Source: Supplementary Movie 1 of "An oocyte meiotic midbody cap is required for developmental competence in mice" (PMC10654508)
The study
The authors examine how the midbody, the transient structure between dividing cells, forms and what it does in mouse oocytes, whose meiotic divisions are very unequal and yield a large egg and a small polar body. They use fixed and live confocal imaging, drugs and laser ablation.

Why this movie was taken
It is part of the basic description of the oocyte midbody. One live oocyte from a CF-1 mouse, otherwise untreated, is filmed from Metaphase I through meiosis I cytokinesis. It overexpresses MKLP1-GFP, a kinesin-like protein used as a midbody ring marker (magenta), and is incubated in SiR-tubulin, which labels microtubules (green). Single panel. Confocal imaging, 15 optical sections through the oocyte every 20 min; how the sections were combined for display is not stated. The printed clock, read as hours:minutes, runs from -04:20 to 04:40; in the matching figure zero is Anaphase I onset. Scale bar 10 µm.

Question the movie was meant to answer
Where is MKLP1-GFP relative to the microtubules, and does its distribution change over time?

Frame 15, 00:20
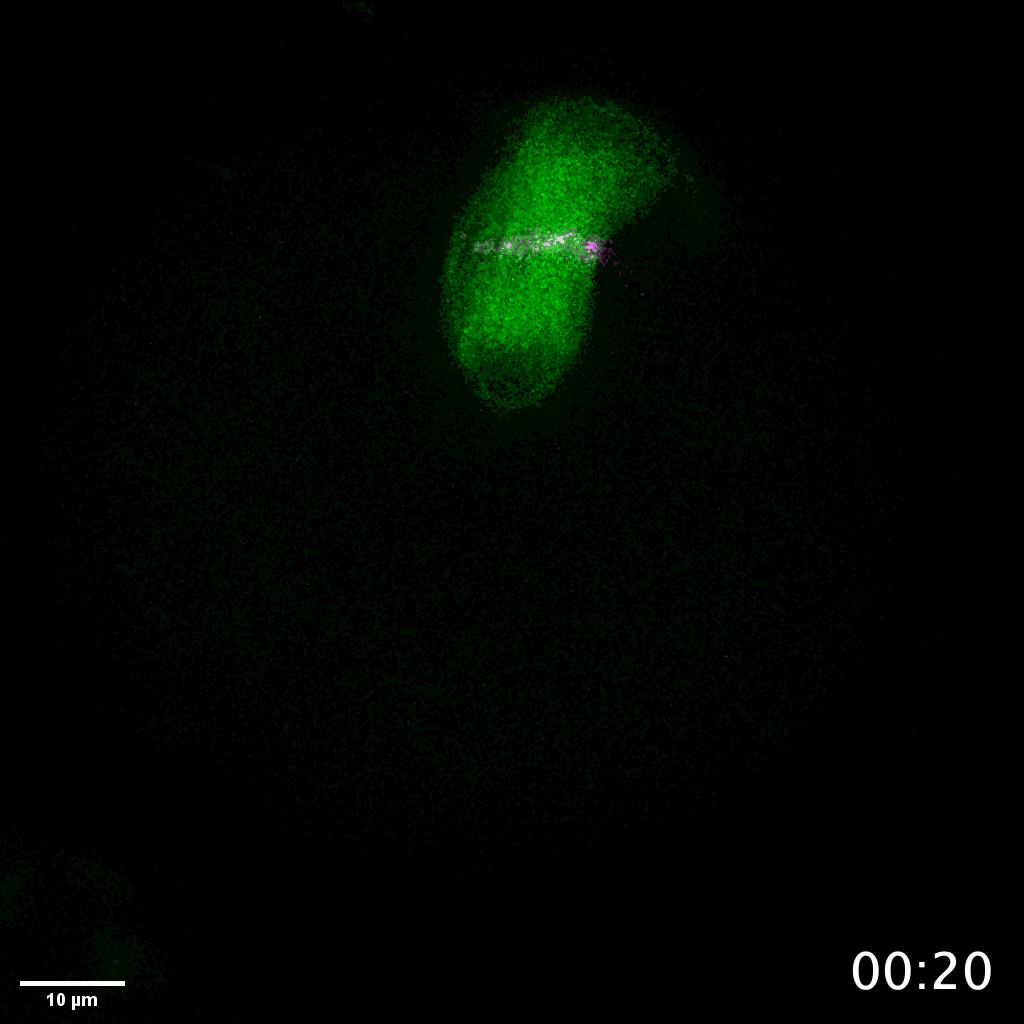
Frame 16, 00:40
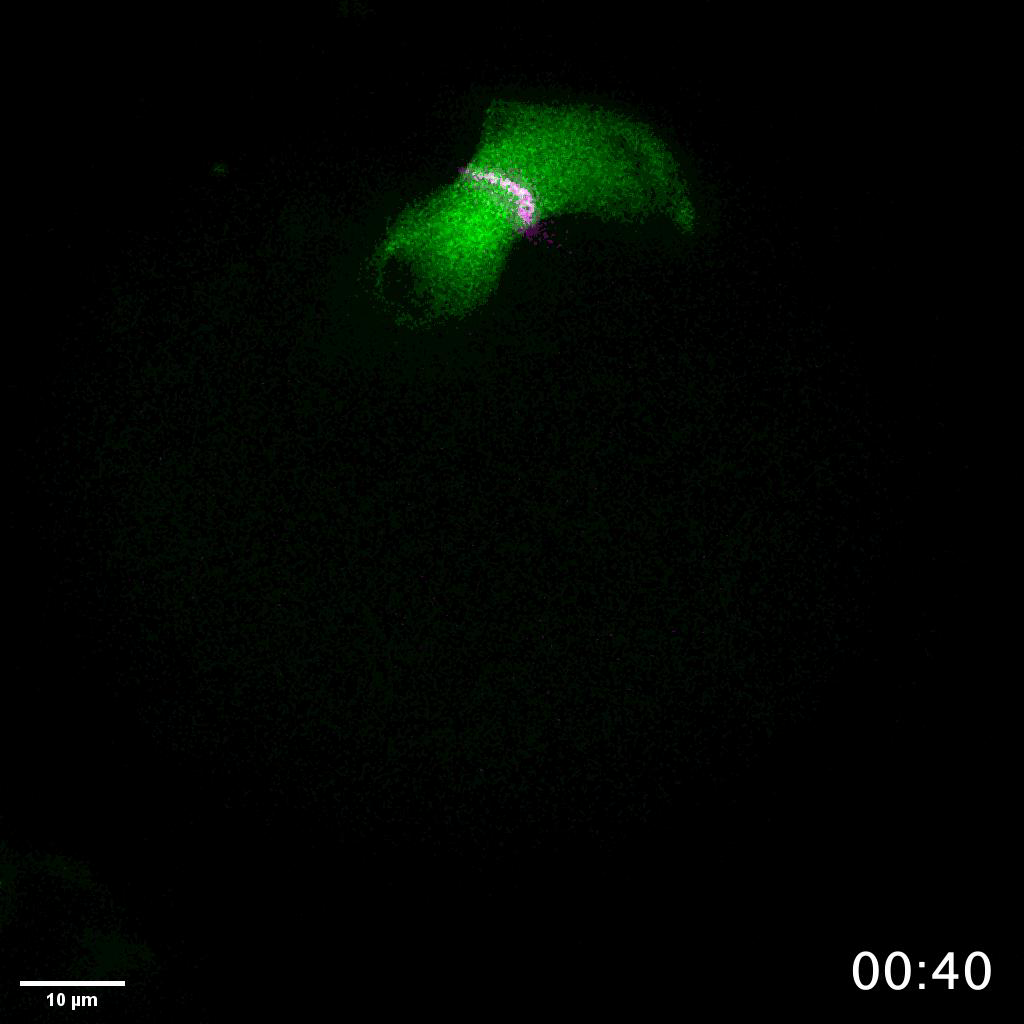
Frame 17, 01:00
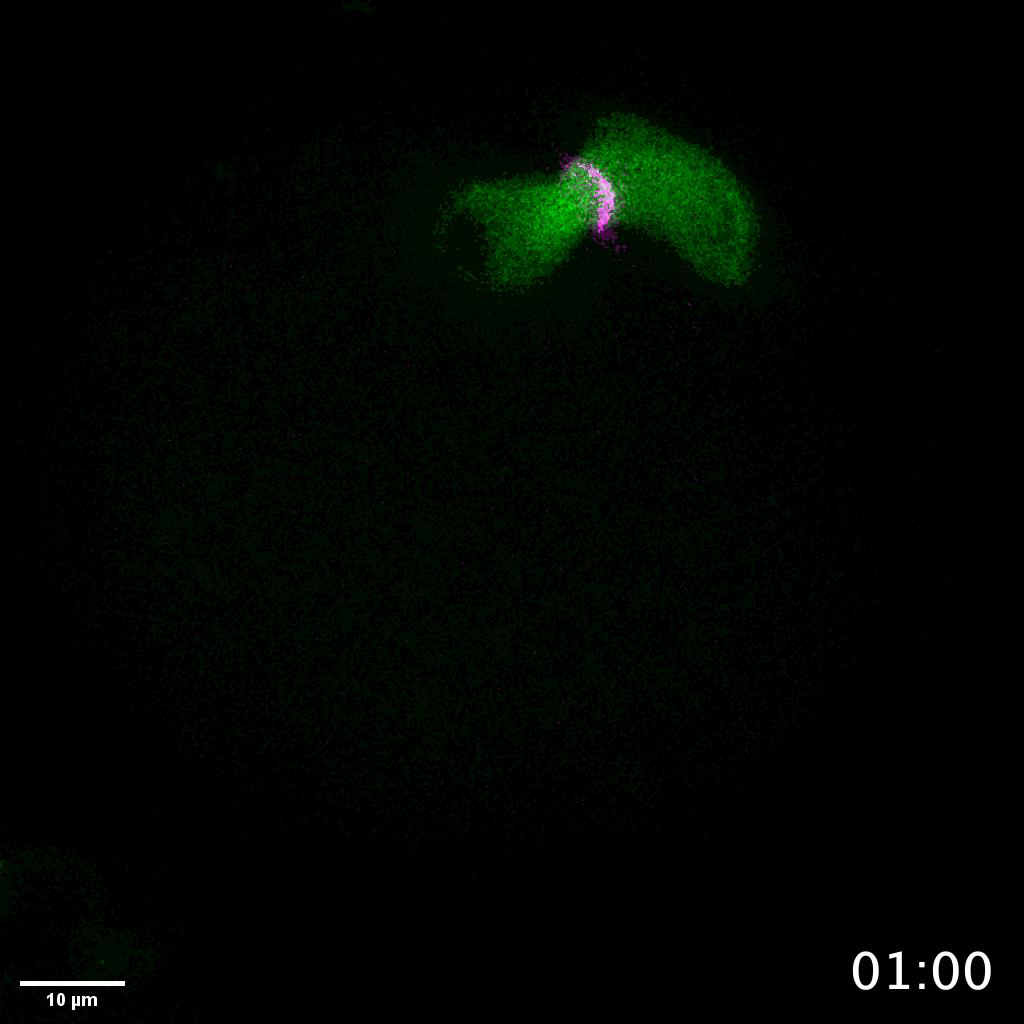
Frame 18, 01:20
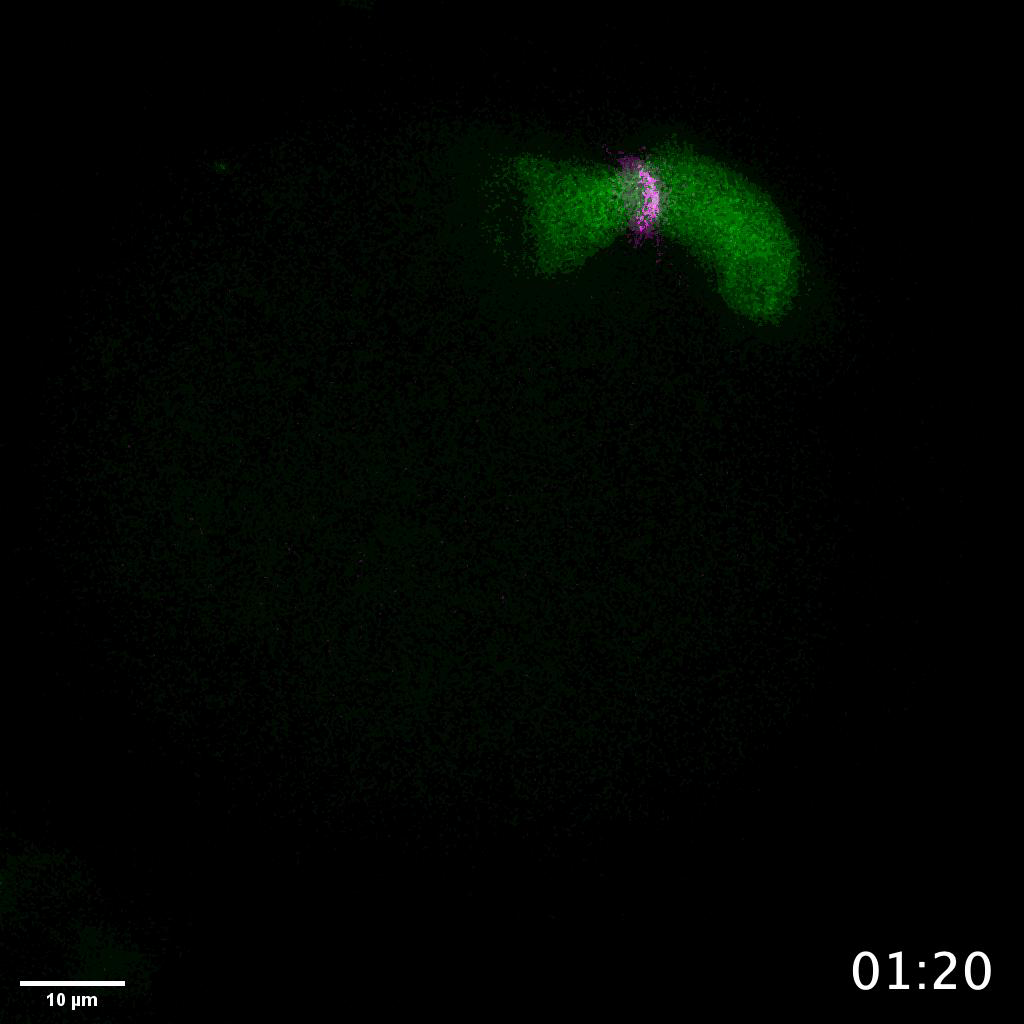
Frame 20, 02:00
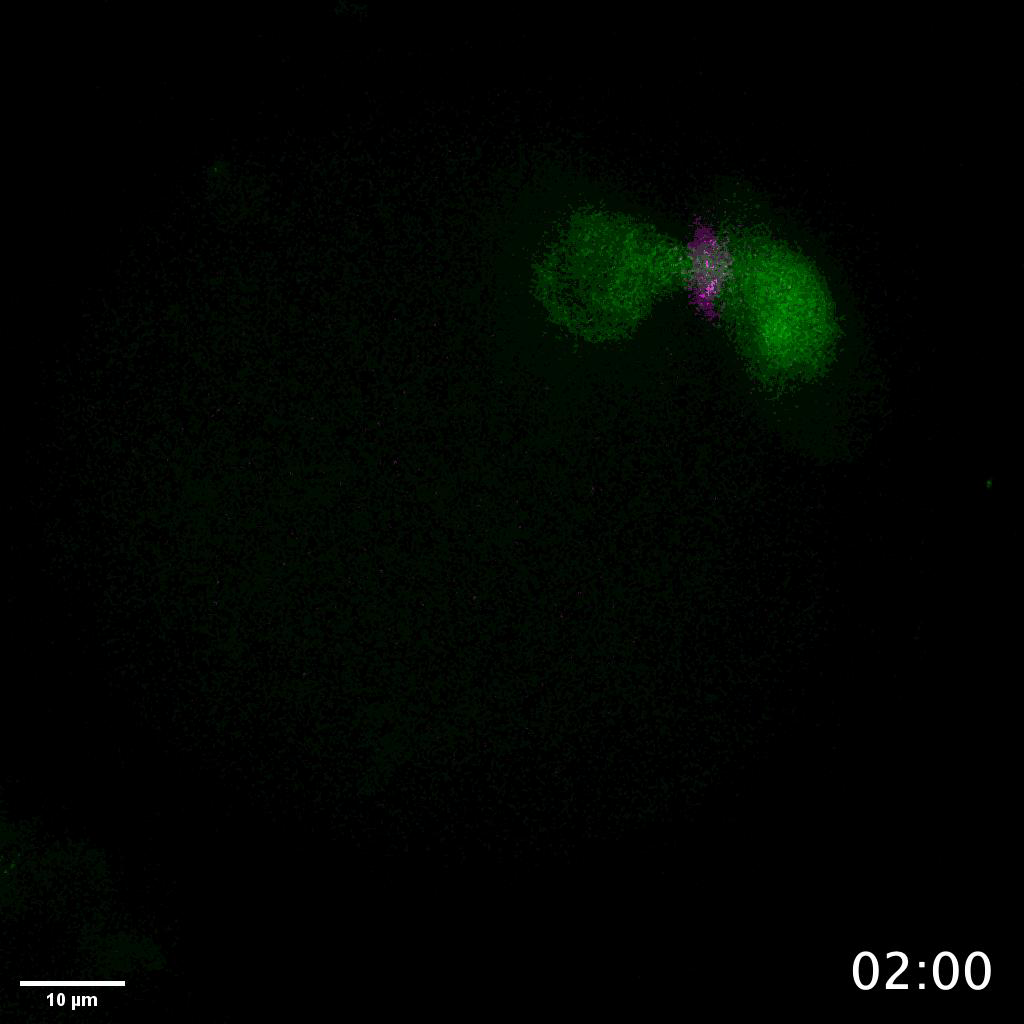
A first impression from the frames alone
The midzone MKLP1-GFP is a one-sided arc, convex toward the polar body, with a weaker haze in its egg-side hollow. Seen: from 00:40 to 01:20 the bright line bows about 2 µm toward the polar body. It stays bowed at 01:40 as it breaks up and is nearly straight by 02:00. The fainter haze lies mainly on the egg side. Established: a classic midbody ring is roughly symmetric about the bridge midplane. Inference: the overlap zone may form a cap or dome whose two faces differ, perhaps because egg-side and polar-body microtubules push or depolymerise unequally. The curvature keeps the same sense while the bridge turns, which favours a real shape. A tilted ring is still possible. The structure may be central to the study itself, so its novelty is uncertain.

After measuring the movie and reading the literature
The bowed band is the known midbody cap
In this one mouse egg the protein band between egg and polar body bulges toward the polar body for about an hour, and the source paper already names this bulge the midbody "cap" and shows it from this very movie.

What could not be tested comes first: no 3D reconstruction of this oocyte is possible here, and the authors state that the live cap lay in one z-slice. The rest rests on one oocyte in detail, a second live oocyte in part, and the paper's fixed images.

When the oocyte pinches off its polar body, MKLP1 gathers at the midzone and then marks the midbody. The first reader saw this band bow toward the polar body with fainter haze behind it. That is there in 4 of 4 frames. The bow is 1.55 µm at 00:40, 1.67 at 01:00, 1.22 at 01:20 and 1.07 at 01:40. It falls to about 0.5 by 02:00 and scatters from -0.42 to +0.17 from 02:40. It keeps its sense when the measuring axis is rotated by 30 degrees, or is taken from the microtubules alone. Signal behind the ridge is stronger on the egg side, for example 46% against 16% of peak at 01:00. At 00:20 it is not.

A tilted flat ring cut off-centre could imitate the curve: simulated, it bows by 1.6-2.2 µm. But it then has almost no one-sided haze (index 0.05-0.11, against 0.28-0.57 measured), whereas simulated domes show both. The simulation assumes a uniform ring. A kinked bridge is unlikely, since the kink is about 10 degrees when the bow is largest.

The second live oocyte has egg-side haze in 3 of 3 frames but a robust bow in only 1 of 3. A fixed control is a hollow cup pointing to the polar body. A compressed, symmetrically dividing oocyte has a flat plate. The nocodazole example keeps a distorted shell.

So the cap reading is supported, but it is the source paper's main result. The text describes the cap, its direction and its regression, and Fig. 1j enlarges it from this same oocyte at 01:00, 01:20, 01:40 and 02:20. Endogenous MKLP1 and STED images show the dome. Compression, nocodazole, EB3 and ablation were also done. A later review repeats the account.

Untested here are the nature of the haze and the cause. Unequal microtubules are the paper's favoured cause, not separated from mechanics or actin. What is left is a curvature time course with an early onset, seen in one of two live oocytes, which is too little for a claim.

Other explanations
1. Flat ring cut off-centre while tilted (about 3%). For: in simulation this gives a sagitta of 1.6-2.2 µm at 40-60 degrees tilt, as large as observed, so curvature alone cannot exclude it, and the display is one slice. Against: in those strongly curved cases the haze index is only 0.05-0.11, versus 0.28-0.57 measured; a ring cut through its centre or fully projected is not curved (0.00 to -0.03). Simulation assumes a uniform ring; an uneven one was not modelled. Fixed 3D and STED views show a dome.
2. Kinked bridge bends a flat band (about 1%). For: arms are kinked 22 degrees at 00:40. Against: the kink is only 10 and 9 degrees at 01:00 and 01:20, where the bow is 1.67 and 1.22 µm.
3. Overexpression, saturation or display artefact (under 1%). Against: at most 2.3% saturated pixels; endogenous staining shows the cap.

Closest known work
PMC10654508 (opened): the source; same structure, same oocyte, same direction and same regression. Only a curvature time course is missing. PMC13689505 (opened at keywords): review restating the ring-plus-cap that protrudes toward the polar body and is not described in canonical mitotic midbodies. PMC10602078 (not opened): preprint of the source. PMC7760350 (opened at keywords only): ascidian polar-body midbody remnant; no midbody cap in the passages returned.

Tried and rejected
The first haze index (summed tails) gave 0.70 at 01:40 and 2-3 in late frames without a ridge; replaced by fixed windows. My first draft said constant curvature sense excluded a tilted ring and that Movie 2 repeats the bow at 00:40-01:20; simulation and axis rotation showed both were too strong, so they were narrowed. Movie 6 was rejected as a negative control.

